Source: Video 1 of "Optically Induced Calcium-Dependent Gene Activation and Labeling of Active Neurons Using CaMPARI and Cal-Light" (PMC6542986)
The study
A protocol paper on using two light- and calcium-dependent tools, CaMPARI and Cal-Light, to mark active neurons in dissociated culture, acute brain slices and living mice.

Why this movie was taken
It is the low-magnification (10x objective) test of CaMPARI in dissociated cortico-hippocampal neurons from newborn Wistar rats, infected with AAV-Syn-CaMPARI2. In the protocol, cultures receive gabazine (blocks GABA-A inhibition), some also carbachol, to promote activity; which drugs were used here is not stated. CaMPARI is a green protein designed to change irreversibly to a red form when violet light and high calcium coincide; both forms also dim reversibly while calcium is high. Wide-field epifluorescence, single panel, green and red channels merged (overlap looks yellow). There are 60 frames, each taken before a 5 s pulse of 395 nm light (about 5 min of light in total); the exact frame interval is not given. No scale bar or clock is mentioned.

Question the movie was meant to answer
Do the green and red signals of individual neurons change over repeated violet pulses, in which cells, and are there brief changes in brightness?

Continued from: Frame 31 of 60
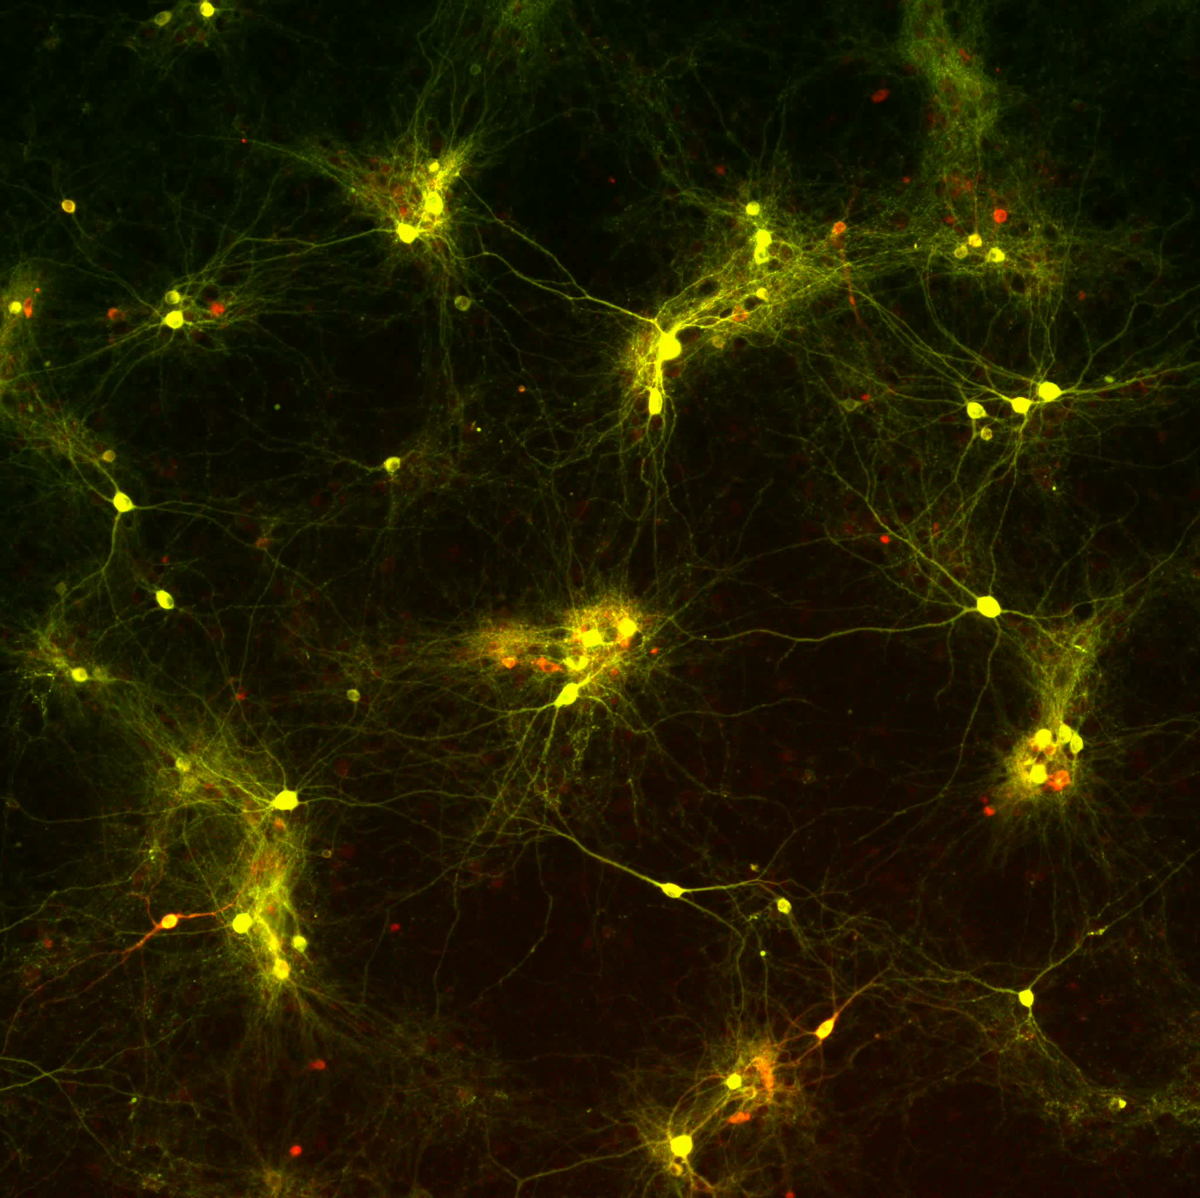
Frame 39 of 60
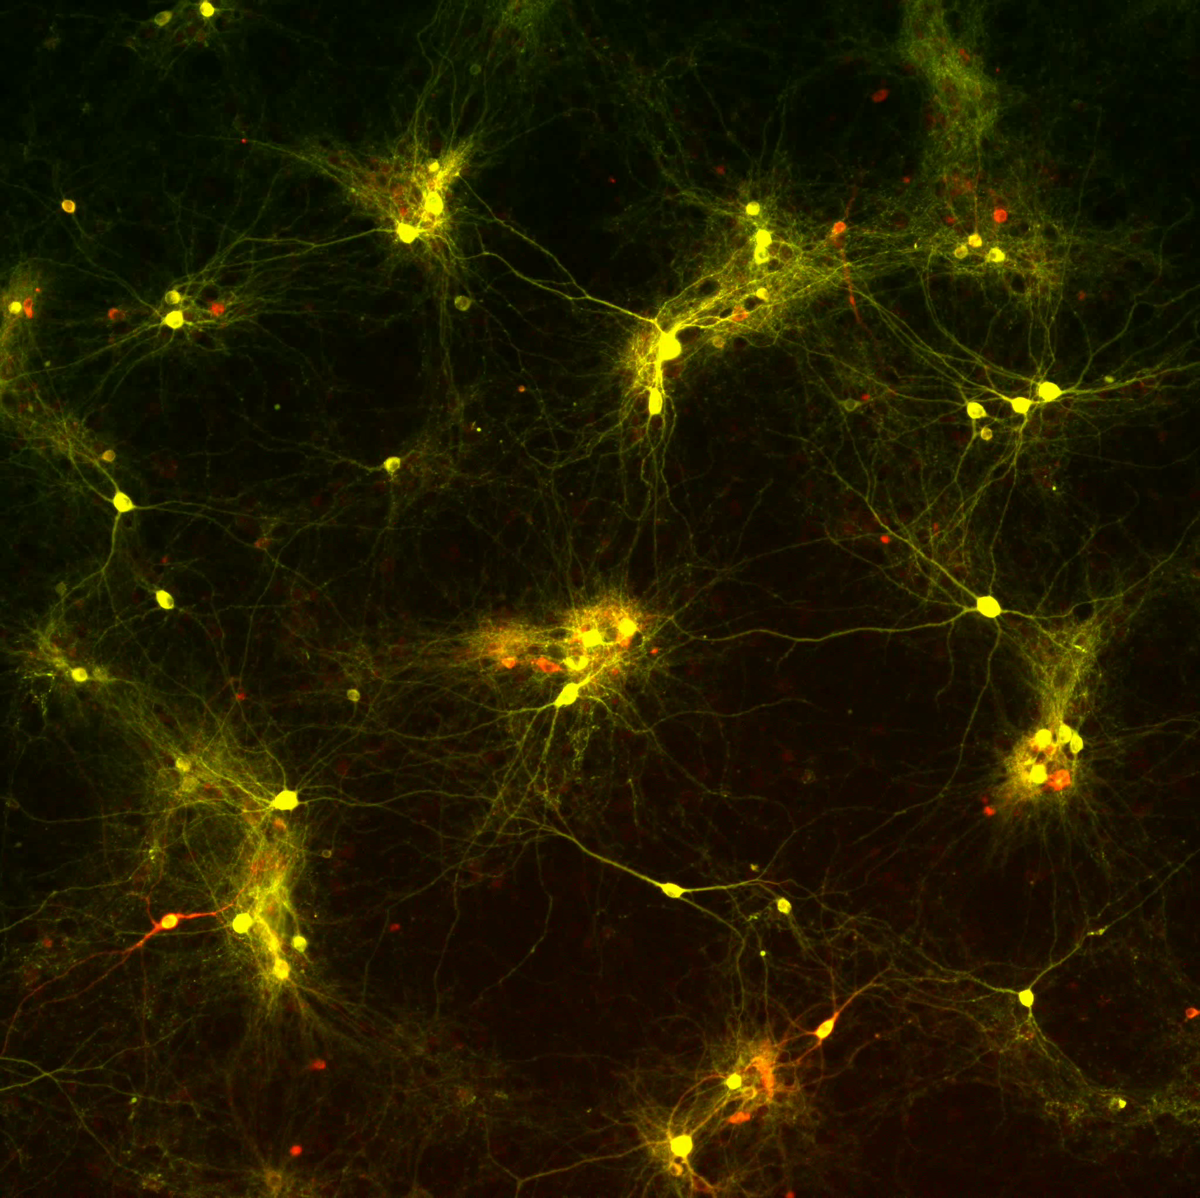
The co-active neurons go through another calcium episode and add to their converted CaMPARI2. At frame 36 the lower-left neuron fades to a ring and its dendrites nearly vanish, while converted somata in the central and right-hand clumps dim strongly and the lowest clump more weakly. The lowest clump is largely back by frame 37. The central and right-hand somata and the lower-left dendrites follow by frame 38, but the lower-left soma still recovers at frame 39. Thin dendrites, with much membrane per volume, probably clear calcium faster than the soma.

The lower-left dendrites then carry stronger converted signal than at frame 31, while the soma still looks mixed. Its unconverted signal has nevertheless fallen since the earlier episodes, so conversion is under way there too, partly hidden by saturation of the converted-form signal.

Beside the upper central clump, a compact body strong in the converted-form channel now shows a clearer converted process, so it is probably a neuron rather than debris; not all such bodies should be dismissed. Most other neurons change only slowly, with about 5% more converted signal over this interval, so strong conversion remains selective.

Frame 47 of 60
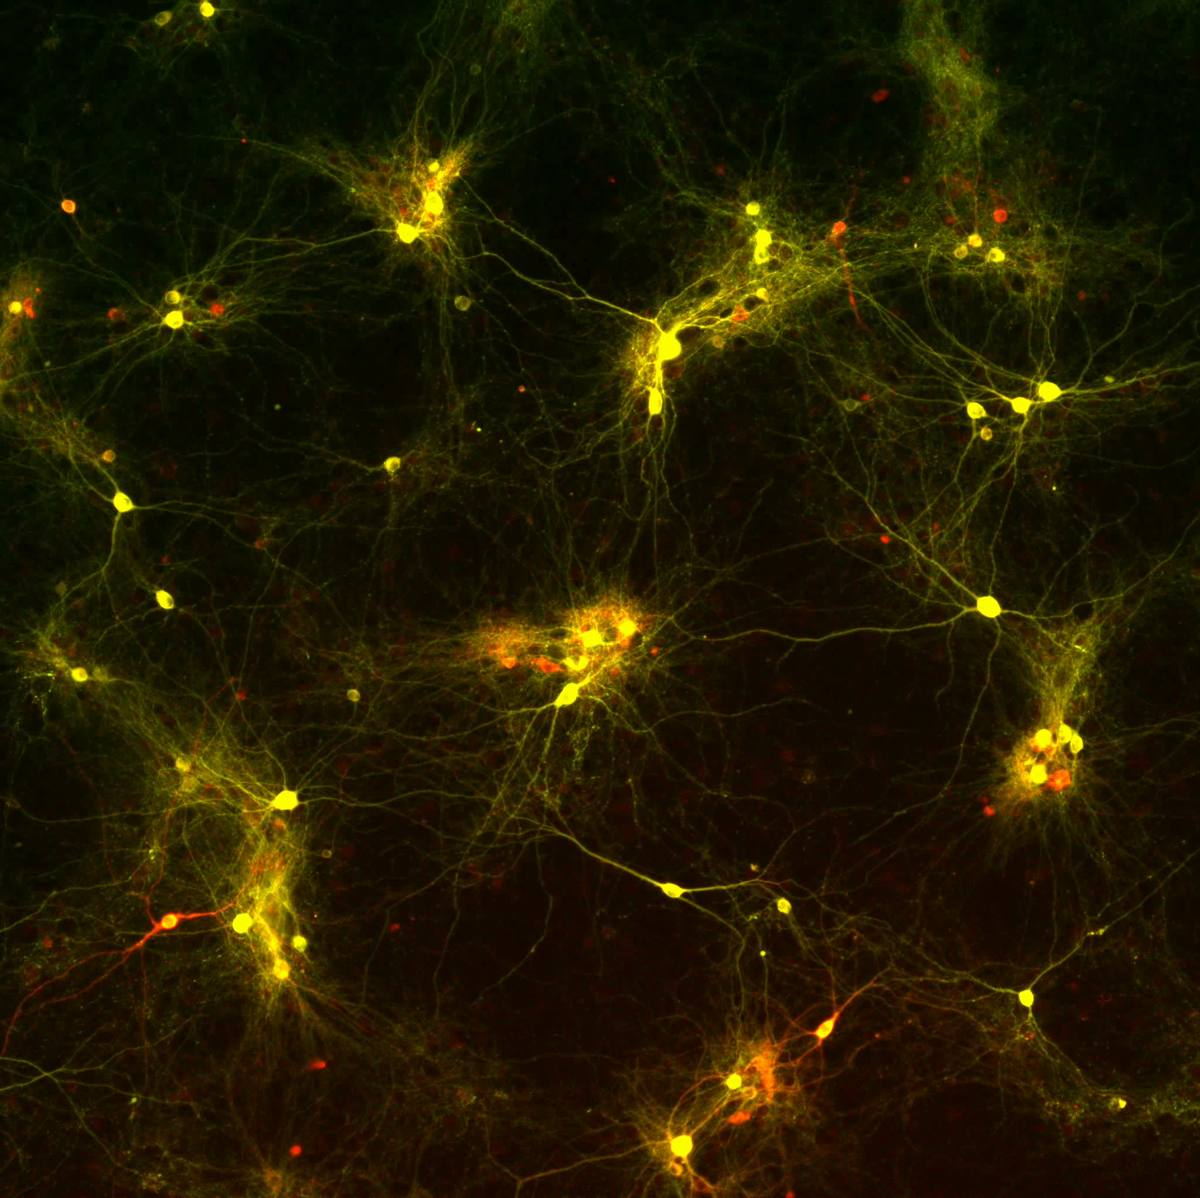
The co-active neurons go through another calcium episode, which now reaches cells in the upper-left part of the culture. At frame 42 the lower-left soma dims and its dendrites almost disappear, and converted somata in the central and right-hand clumps fade with it, while the lowest clump and spindle-shaped cell respond weakly. The isolated upper-left soma, which had only weakened slightly before, loses more than half its signal, and parts of the upper-left clump and of the clump at the left margin dim too. Membership of the active group therefore varies from burst to burst, as expected if excitation spreads through different routes.

Most dimmed cells are largely restored by frame 44, although the lower-left soma takes slightly longer. The upper-left soma returns with clearly more converted CaMPARI2 and less unconverted, a step directly tied to its dimming. The lower-left soma, which looked mixed before, now leans toward the converted form because enough of its unconverted pool has been cleaved.

At the current frame the small cell at the right margin again dims almost to background while the others stay bright, so it keeps a rhythm partly its own. Most other neurons drift only slowly.

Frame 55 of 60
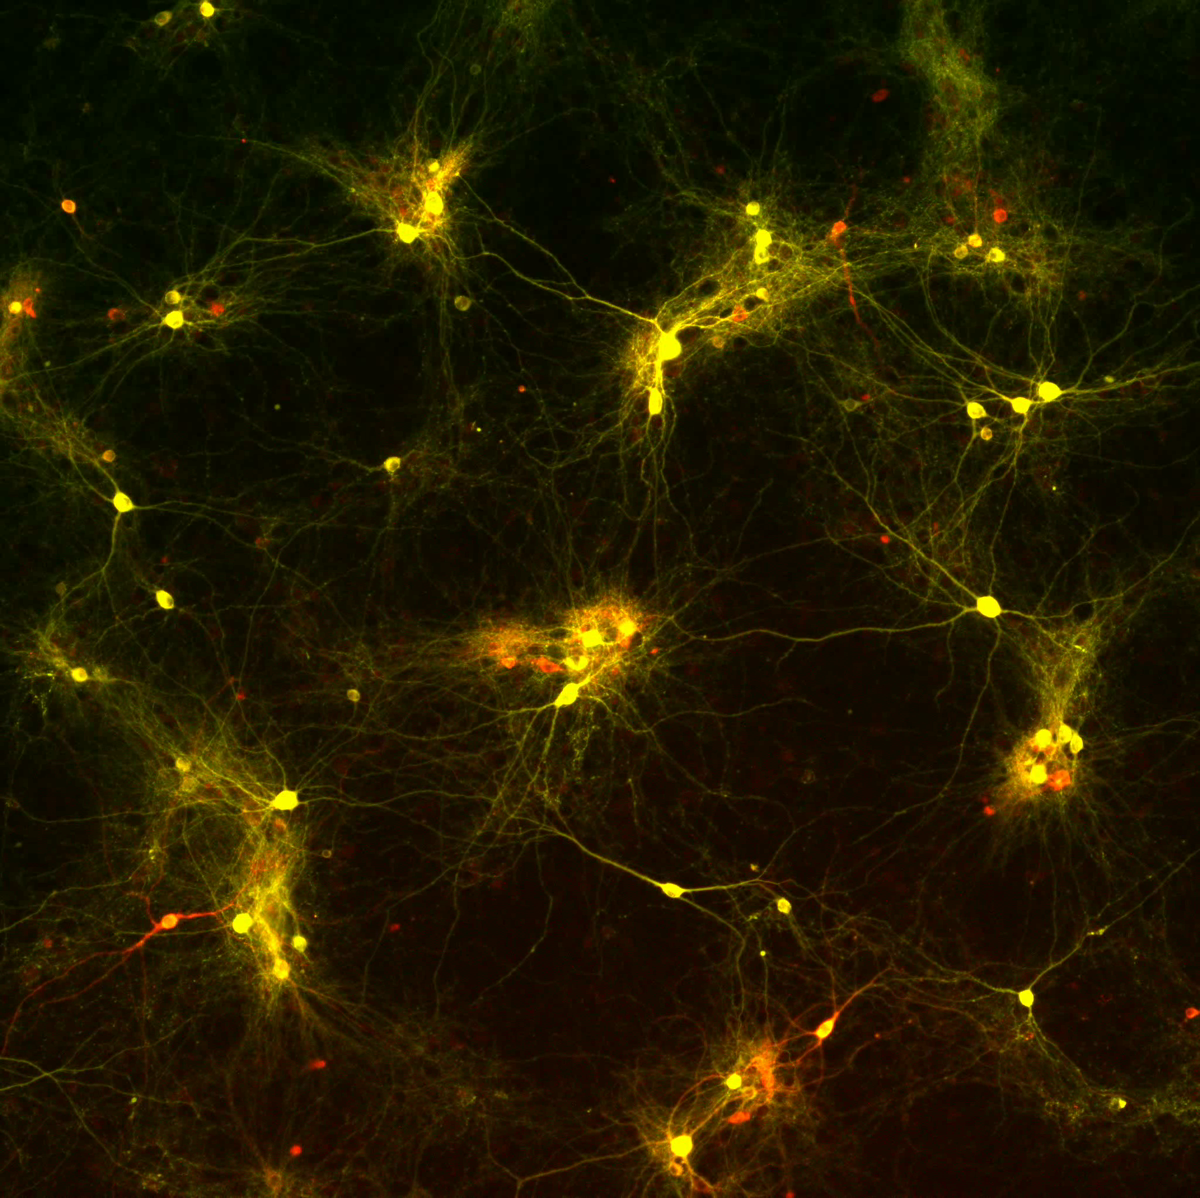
The group as a whole has gone quiet, but the lower-left neuron goes through a calcium episode on its own. Its dendrites lose about a third of their converted signal at frame 52 while the soma is almost unchanged; at frame 53 the dendrites remain dim and the soma fades too, and both largely recover by frame 55. The central and lowest clumps and the spindle-shaped cell hold their brightness throughout. Dendrites leading the soma would fit synaptic input raising dendritic calcium before somatic firing, or simply thin processes filling faster. This neuron can therefore be active without its usual partners.

Its soma is left with less unconverted CaMPARI2 than before, so the solo episode also added to its record. The partners retain their converted signal through the pause, as expected of a permanent product. Burst timing in cultured networks is naturally irregular, but bursts between images would also be missed.

The small cell at the right margin regains its signal over frames 48 to 51, ending its own dimming, with slightly more converted signal than before. Most other neurons add only about 3% converted signal here, but after 54 pulses, about 270 s of violet light, this slow drift has become visible. Their processes remain intact.

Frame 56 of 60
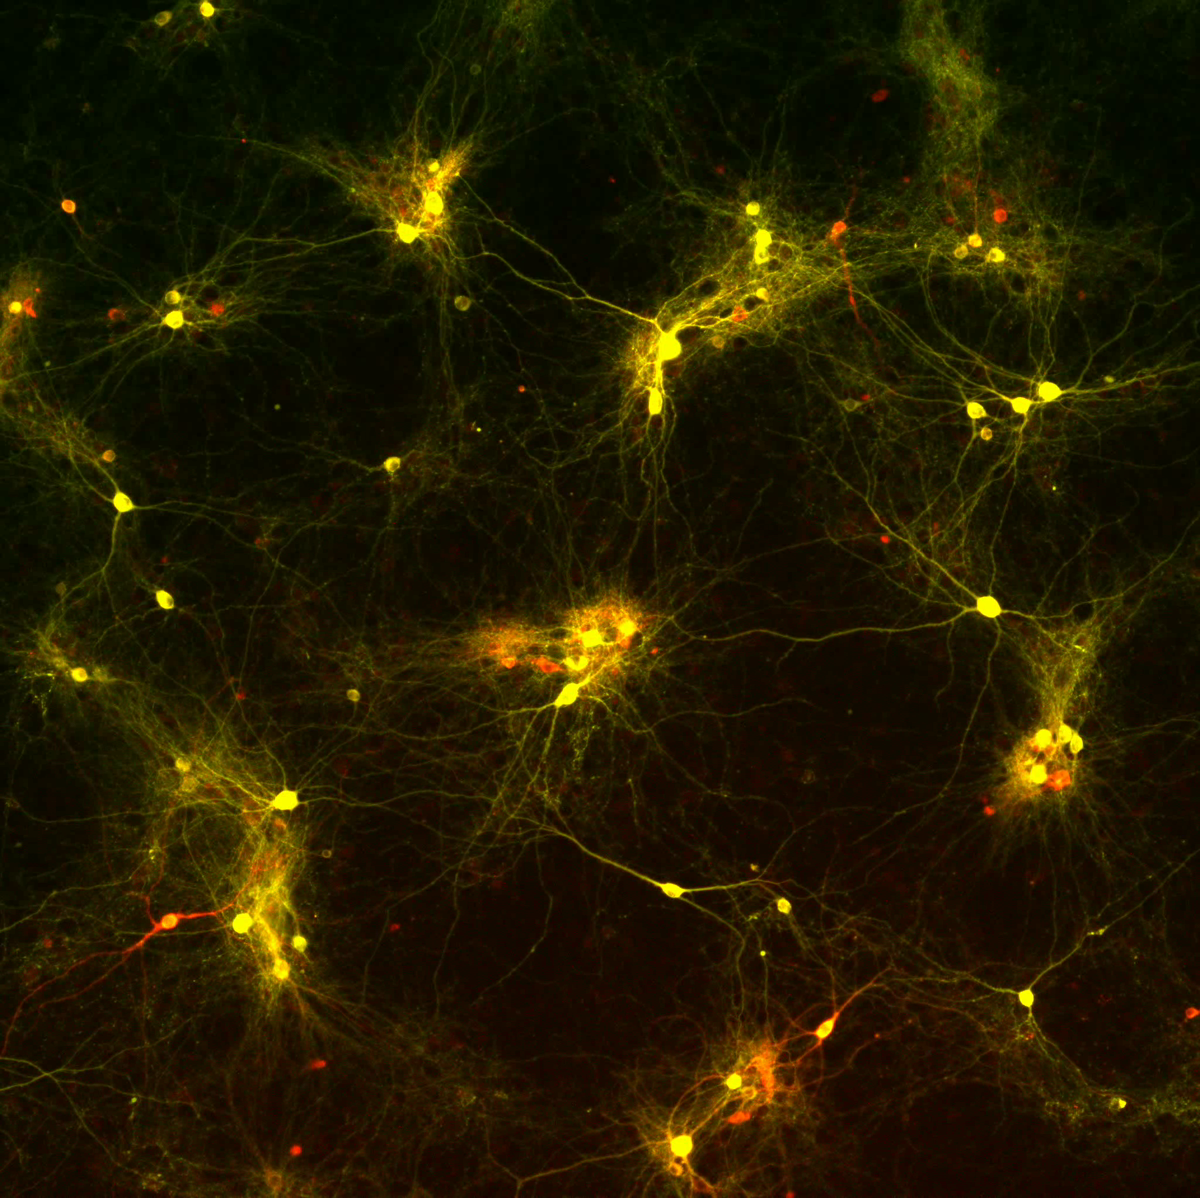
The network shows no visible change over this single pulse: the co-active neurons have no calcium episode at this imaging moment. The lower-left neuron has finished recovering from its solo episode, with soma and converted dendrites back at nearly full strength, and the central and lowest clumps and the spindle-shaped cell hold both brightness and balance. A brief burst between the two images could still have been missed.

The stability is informative. One more 5 s violet exposure adds no obvious converted CaMPARI2 in either the previously active cells or their neighbours, which supports the view that violet light without a large calcium rise converts little sensor per pulse. It does not mean none: the slow drift in quiet neurons averages about half a percent of their signal per pulse, too little to see in one step. The converted signal also persists without the cells firing visibly, as an irreversible product should. Intact processes and steady somata give no sign of sustained calcium overload after about 275 s of violet light.

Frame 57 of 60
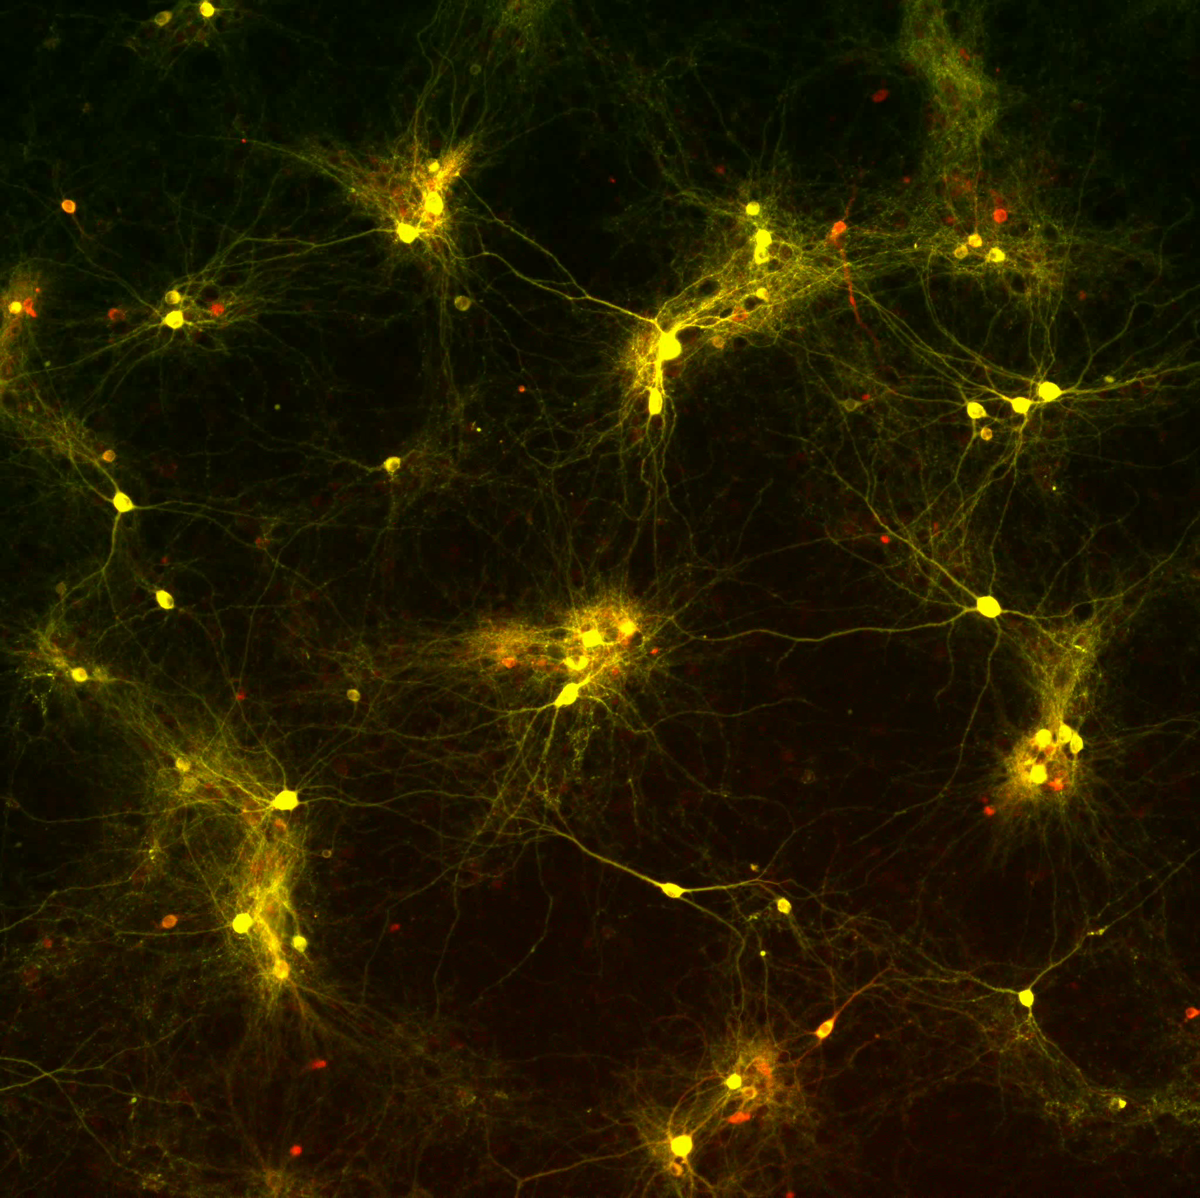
The co-active neurons end their group pause with another shared calcium episode, the clearest since frame 29. Between two successive images the lower-left neuron fades to a faint soma and its converted dendrites all but vanish. The spindle-shaped cell dims to a ring, its nucleus-excluded sensor showing now that the soma is less bright, while the lowest clump, converted parts of the central clump and a converted soma in the right-hand clump fade with it. The lower-left clump soma that joined at frames 14 and 26 also weakens. The upper-left soma and the small marginal cell do not take part.

Neighbouring neurons stay bright and sharp, so calcium-induced dimming of both CaMPARI2 forms is again the best reading, not loss of converted protein. Much the same cells taking part after a long group silence supports a stable core of linked neurons firing irregular bursts, probably through recurrent excitation, with other cells joining only some of them. The lower-left neuron belongs to this core although it fired alone around frames 52 and 53. Some compact converted bodies beside the dimming cells keep their signal, so they are either inactive now or debris. Recovery is not yet visible.

